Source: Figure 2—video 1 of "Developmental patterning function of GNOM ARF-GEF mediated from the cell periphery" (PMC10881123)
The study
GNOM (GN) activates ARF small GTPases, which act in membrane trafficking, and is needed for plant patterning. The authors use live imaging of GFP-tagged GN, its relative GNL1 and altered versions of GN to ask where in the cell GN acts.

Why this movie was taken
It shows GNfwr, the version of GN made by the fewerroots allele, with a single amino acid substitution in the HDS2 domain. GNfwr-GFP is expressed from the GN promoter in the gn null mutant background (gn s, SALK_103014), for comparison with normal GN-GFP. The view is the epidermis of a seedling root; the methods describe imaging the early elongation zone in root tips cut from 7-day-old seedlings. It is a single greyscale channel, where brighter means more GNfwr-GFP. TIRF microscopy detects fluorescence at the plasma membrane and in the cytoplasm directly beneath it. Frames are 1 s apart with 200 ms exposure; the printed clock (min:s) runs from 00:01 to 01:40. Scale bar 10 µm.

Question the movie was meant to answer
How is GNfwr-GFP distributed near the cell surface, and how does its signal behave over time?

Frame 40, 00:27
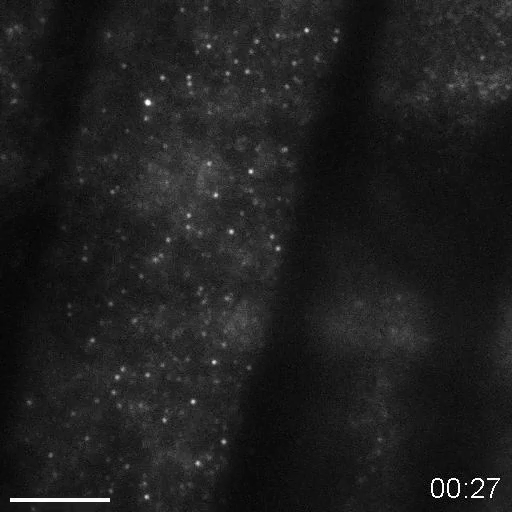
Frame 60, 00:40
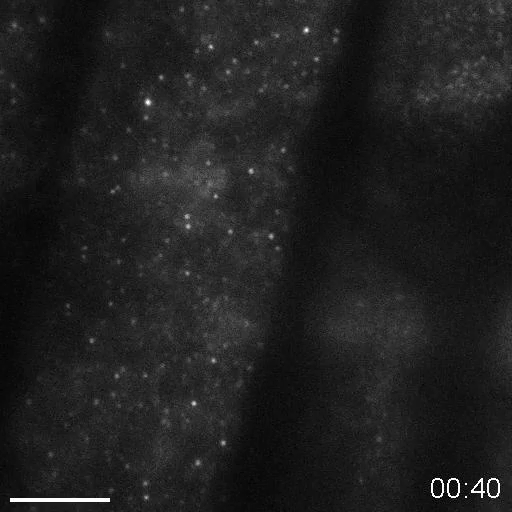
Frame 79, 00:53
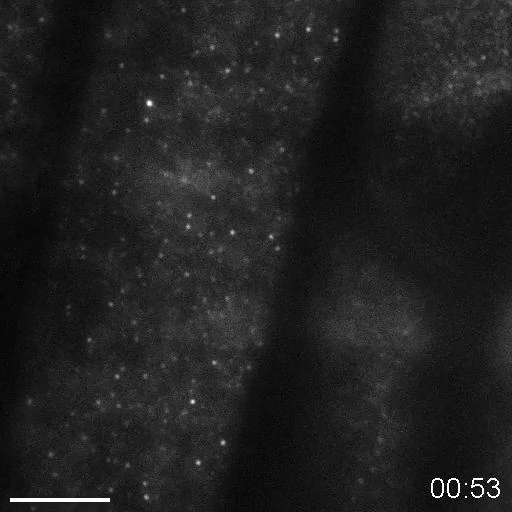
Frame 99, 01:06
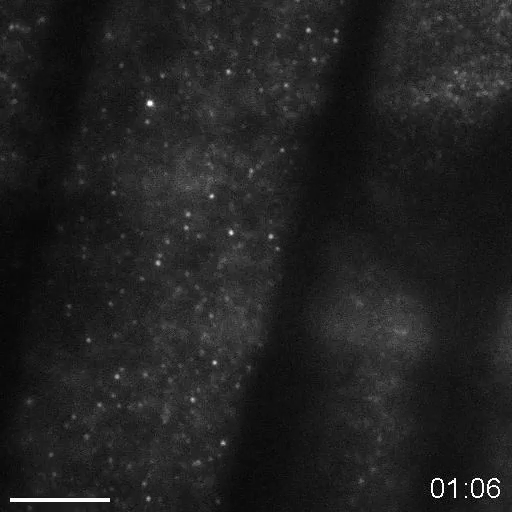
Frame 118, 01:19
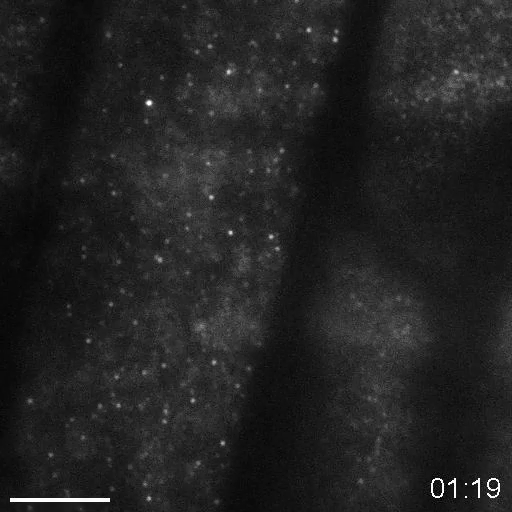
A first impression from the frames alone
A long-lived GNfwr site seems to be established during the movie and then lasts to the end. The notes record a punctum emerging from near background here at about 00:19. In the later sheets a punctum can be found within roughly 0.4 µm of that place in almost every panel through 01:40, giving an apparent residence of more than 70 s. It dims less obviously than many puncta present at the start. So the durable class may not be only a legacy population that bleaches: altered HDS2 may still permit new, lasting attachment. Its onset comes before the shared 00:21 focus recovery, but faint signal nearby at 00:09 means a pre-existing dim site is possible.

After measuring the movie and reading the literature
The lasting GNfwr spot was there already
The spot thought to be newly formed during the movie is a dim spot visible from the first second; a brighter spot appears beside it at about 18-19 s, the two become impossible to tell apart, and one somewhat brighter spot lasts to the end.

Two tests the wider claims need come first. Whether new lasting sites form after bleaching the surface cannot be tested here. Whether an arriving punctum adds lasting signal to a resident was tested and came out negative: 1 of 14 scored visits was followed by a 1.4-fold rise, against 7% by chance, though that test is weak.

The first reader proposed that a long-lived GNfwr site was founded at about 00:19, so that the mutant protein still makes new lasting attachments. There is a real arrival at that moment, but the lasting site is older. Averaged frames and kymographs show a dim, well-formed punctum at the same place from the first second, with amplitude steady near 46 for 17 s. At 18-19 s a brighter punctum appears about 0.5 µm to its right, and a two-spot model is strongly preferred from then to about 34 s. The two draw together, and by 48 s one spot is left at the resident's position. The reader, like a nearest-neighbour tracker, linked the newcomer's onset to the resident's persistence. The reader's own refutation criterion, a clear punctum there before 00:19, is met.

What happened to the newcomer is open. The final spot is brighter than the resident was (71-79 against 46) while references fade, which fits coalescence. But the pair's total signal fell from 131 to 78 through the visit, and five of 83 residents brightened as much or more. I put coalescence and independent brightening level at about 40% each.

Counting births in this one cell, 1 of 85 puncta durable over the last 60 s began near background, and that one sits at an edge whose background was rising. The counter recovered 127 of 150 artificial births, so frequent founding would have been seen. In this cell and over this window, nearly all durable puncta were there early; rarer births, or sites lasting under a minute, are not excluded. Comparison with normal GN is unusable, because Golgi signal makes false births, as GNL1 shows.

The paper reports that many puncta stay docked for 100 s. I found nothing in it on founding or merging, but its Fig 2E shows a GNfwr track nearing a dim resident that then brightens, and other kymographs show tracks that start or brighten part-way. My searches returned no paper on GNOM puncta merging. The founding of a new site is not real here; one possible joining event remains, of low interest until repeated.

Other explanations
1. A truly new lasting site (reader's reading): A is there before 00:19, so refuted for this locus; about 3%.
2. B left, was internalised or bleached, and A brightened independently. For: five of 83 residents rise as much; B falls from ~80 to ~50 before the join; visits do not raise brightness above chance. Against: no return to A's earlier ~46 when B disappears. About 40%.
3. B stays as a separate structure within about 0.2 µm of A. For: two spots again preferred at t43-47. Against: final width is not broadened. About 15%.
4. Focus recovery created B. Against: B precedes it, and A is unchanged at t18-23 (46). Under 2%.
5. Drift or compression. Against: drift under 0.6 px, two spots seen in many raw frames. Under 2%.

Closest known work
Nearest: PMC10881123 (source, opened). Same protein and puncta, residence often over 100 s, limited lateral movement, and an unremarked converging pair in Fig 2E. What differs: no statement found on founding or merging. What is left as new: one resolved pair that becomes one spot, with its brightness measured.
PMC8748900 (opened by keyword): GNOM-GFP with PRAF proteins; no TIRF residence or merging in the passages returned.
PMC5401915 (opened by keyword): TIRF of endocytic proteins at the plant surface; different structures, no merging passages.
PMC6601011 (search opening only): plant membrane clusters and their mobility; not GNOM.
Okumura 2013 and Adamowski & Friml 2021a are cited by the source; not found or opened.

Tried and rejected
Nearest-neighbour tracking listed 13 late-starting long tracks in the main movie, this site among them: it starts on B and then follows A, the reader's own error. Others: (147,376) was a relinked moving spot; (140,404) was present, faded at ~14-23 s and returned; (285,106) appeared sharply at 24 s, fell from 29 to 8, then stayed at 8-19, a possible new site too faint to decide and not counted as durable.
Joining-pair search missed the visible event; its nulls are not used.
Visit test: finds this site at two of three thresholds (not at the highest), and some scored visits are probably the resident itself wandering (ring signals of 94-119), so it is weak as well as negative. It gives the visit as ending at 24 s, where the fit resolves B for longer.
GNfwr vs GN births (1/85 vs 14/112, Fisher p 0.002): rejected as biology because GNL1 gives 11/24 'births' and 12/24 'deaths'.
Births vs reversed losses (1/85 vs 9/93, p 0.02): bleaching gives the same sign.

